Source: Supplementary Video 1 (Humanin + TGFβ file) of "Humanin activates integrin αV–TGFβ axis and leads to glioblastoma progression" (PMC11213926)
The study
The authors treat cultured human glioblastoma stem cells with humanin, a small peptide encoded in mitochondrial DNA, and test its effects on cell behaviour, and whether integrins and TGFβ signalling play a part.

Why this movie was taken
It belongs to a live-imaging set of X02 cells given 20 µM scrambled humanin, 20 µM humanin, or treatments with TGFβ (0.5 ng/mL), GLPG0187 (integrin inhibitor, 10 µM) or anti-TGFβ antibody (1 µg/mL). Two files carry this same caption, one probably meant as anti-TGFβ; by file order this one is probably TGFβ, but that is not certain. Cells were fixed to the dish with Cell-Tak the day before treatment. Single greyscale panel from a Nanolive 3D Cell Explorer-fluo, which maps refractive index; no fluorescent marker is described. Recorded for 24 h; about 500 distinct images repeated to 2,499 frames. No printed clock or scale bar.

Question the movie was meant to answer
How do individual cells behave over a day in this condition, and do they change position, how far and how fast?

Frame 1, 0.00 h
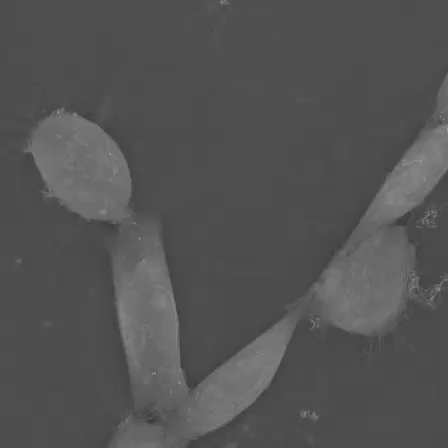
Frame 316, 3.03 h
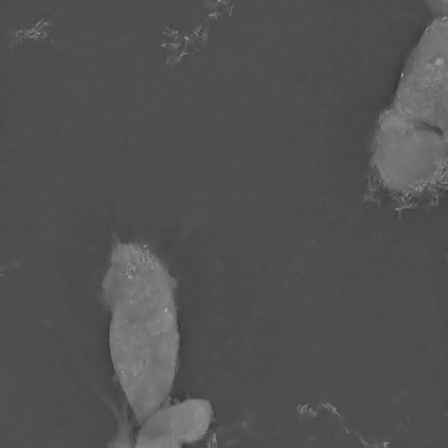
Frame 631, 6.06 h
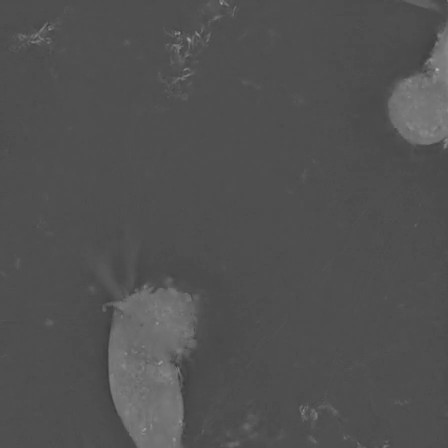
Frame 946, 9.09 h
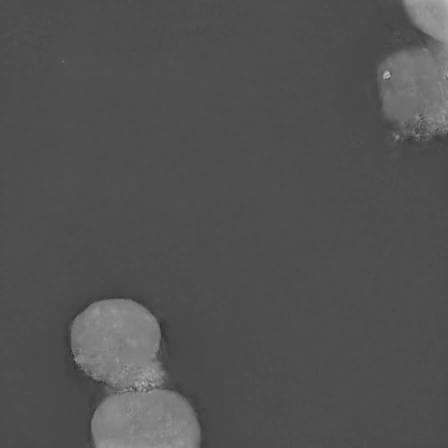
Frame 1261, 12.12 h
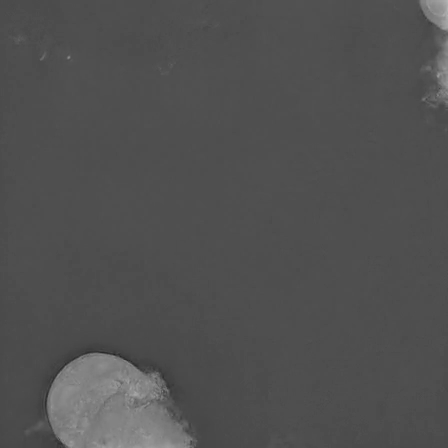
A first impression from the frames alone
The partner cell seems to vanish into the strap-shaped cell on one flank and re-emerge on the opposite flank. Seen: at 2.05 to 3.03 h the oval cell bulges from the strap-shaped cell's flank facing away from the separated group. By 3.42 h the sheet shows one smooth, tapered body with no second contour. A blebbing lobe then grows on the other flank (4.80 to 6.17 h) and becomes a rounded cell. The notes link the lobe to the partner but do not explain the change of side or the interval with no second outline. Inference: the cell may have crawled over or under its neighbour, been transiently enclosed (cell-in-cell), or the two may have changed places as one slid out of the field. Crossing a partner while keeping contact would be an unusual way to compact a chain.

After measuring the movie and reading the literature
A tumour cell's bulge switches sides of its neighbour
In one event in one movie, the bulge of a rounded glioblastoma cell fades on one side of a long neighbour as a bulge appears on the other within about 15 minutes; the cell may have slid across its neighbour, but this single optical view cannot prove it, and the reported hour-long "vanishing" is not there.

What cannot be settled comes first. Proof of a crossing needs the 3D stack or labelled membranes. The movie is one unlabelled plane, and the upper cell's nucleus was never followed. This is 1 event in 1 movie, with no exact match in 4 others.

A rounded glioblastoma cell rests on the tip of a long, strap-shaped neighbour. From about 1.6 to 3.1 h it bulges from the left flank. The bulge becomes translucent and is gone by 3.2 h, while a halo appears on the right at 3.2-3.3 h and is blebbing by 3.7 h. Profiles show the left shoulder falling and the right rising within about 15 min. So the change of side is real as an appearance.

The long disappearance is not. Only one or two sampled frames lack a clear outer bulge, not the 1.4 h between the widely spaced stills. Nor is the body without a second contour: a dark line crosses it through the switch. That line is the strongest mid-body dip in 8 of 11 frames tested, but not in three just before the switch. In a refractive-index view two cells in line can share one smooth outline.

I favour a shift of the upper cell across the strap's tip in another plane, at about 60%, more likely over than under because the lobe is hazy while dish particles are sharp. Several measurements count against it. Debris sharpness rose in one window and fell in another around the switch, and only one of three was flat. A faint veil already lay on the right edge at 2.1-2.6 h, and the tuft on the tip stayed central. The right lobe shrank again at 4.0-4.8 h. These suit a cell that straddles the tip throughout and merely withdraws on one side and blebs on the other (about 25%), or a plane shift that exaggerates the change (about 10%).

Enclosure is unlikely: no vacuole is seen, and entosis stages lasted hours. Exchange of places is unlikely: a similar nucleus lies in the lower body before and after, though it was unclear from 3.8 to 5.3 h. The later sudden rounding coincides with a focus drop.

The source paper plots only velocity and distance from points about 1.9 h apart; Fig. 6 has no stills. Passing after contact is an established collision outcome. What is left is a possible single case in these cells, with no evidence on cause or treatment.

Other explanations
(a) No crossing: the upper cell straddles or caps the strap's tip throughout, withdraws its left side and blebs out to the right; about 25%. For: right-hand veil at 2.1-2.6 h, central tuft, internal line near the original junction, lobe shrinking at 4.0-4.8 h, smooth oval area in the upper body at 3.8-5.1 h. Against: left loss and right gain are close in time, which this rival allows but does not require.
(b) A shift of plane accounts for most of the switch, revealing a different level of two overlapped cells; about 10%. For: top-left debris sharpness up about 20% from f286 to f326; bottom-right down. Against: wide upper window flat; the left bulge shrinks gradually over an hour before.
(c) Transient enclosure (cell-in-cell), about 2%. No vacuole or closed inner outline seen; gap of minutes, against about 1 and 7 h for the first two entosis stages (PMC5624876).
(d) Third cell makes the right lobe, about 2%: none seen arriving.
(e) The two cells exchange places, about 1%: a similar nucleus is in the lower body before and after, though not followed from 3.8 to 5.3 h.

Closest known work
Nearest opened: PMC3773336 (passages). Neural crest cells colliding on lines move apart, stick or walk past; cells with contact inhibition do not crawl over neighbours. Same: one cell passing another after contact. Left as new: only a possible single instance in glioblastoma stem cells that stay attached.
PMC5161303 (passages): flat model of collisions; cells squeeze past, and some fail to separate and pass again. Same: passing with continued contact. Differs: side by side, no third dimension.
PMC5624876 (passages): entosis in adherent A431 and MCF7; 4 of 13 inner cells exited. Same: entry and exit. Differs: hours, with a vacuole.
Not opened, search text only: PMC10483614 (cluster coalescence); PMC9934342 (contact inhibition in glioblastoma histology).

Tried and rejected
Automatic left and right outlines were unstable because protrusions moved the detected top; profiles replaced them. Debris registration gave erratic offsets of several px and was not relied on. The free-window dip search is biased; the comparison with other positions supports it in 8 of 11 frames and fails in 3. My earlier statement that debris focus was steady across the switch was too strong and is withdrawn: one window of three was flat, one rose, one fell. My earlier 75% for a crossing is lowered to 60%. Cell-in-cell and exchange of places are unlikely. No treatment effect can be claimed.

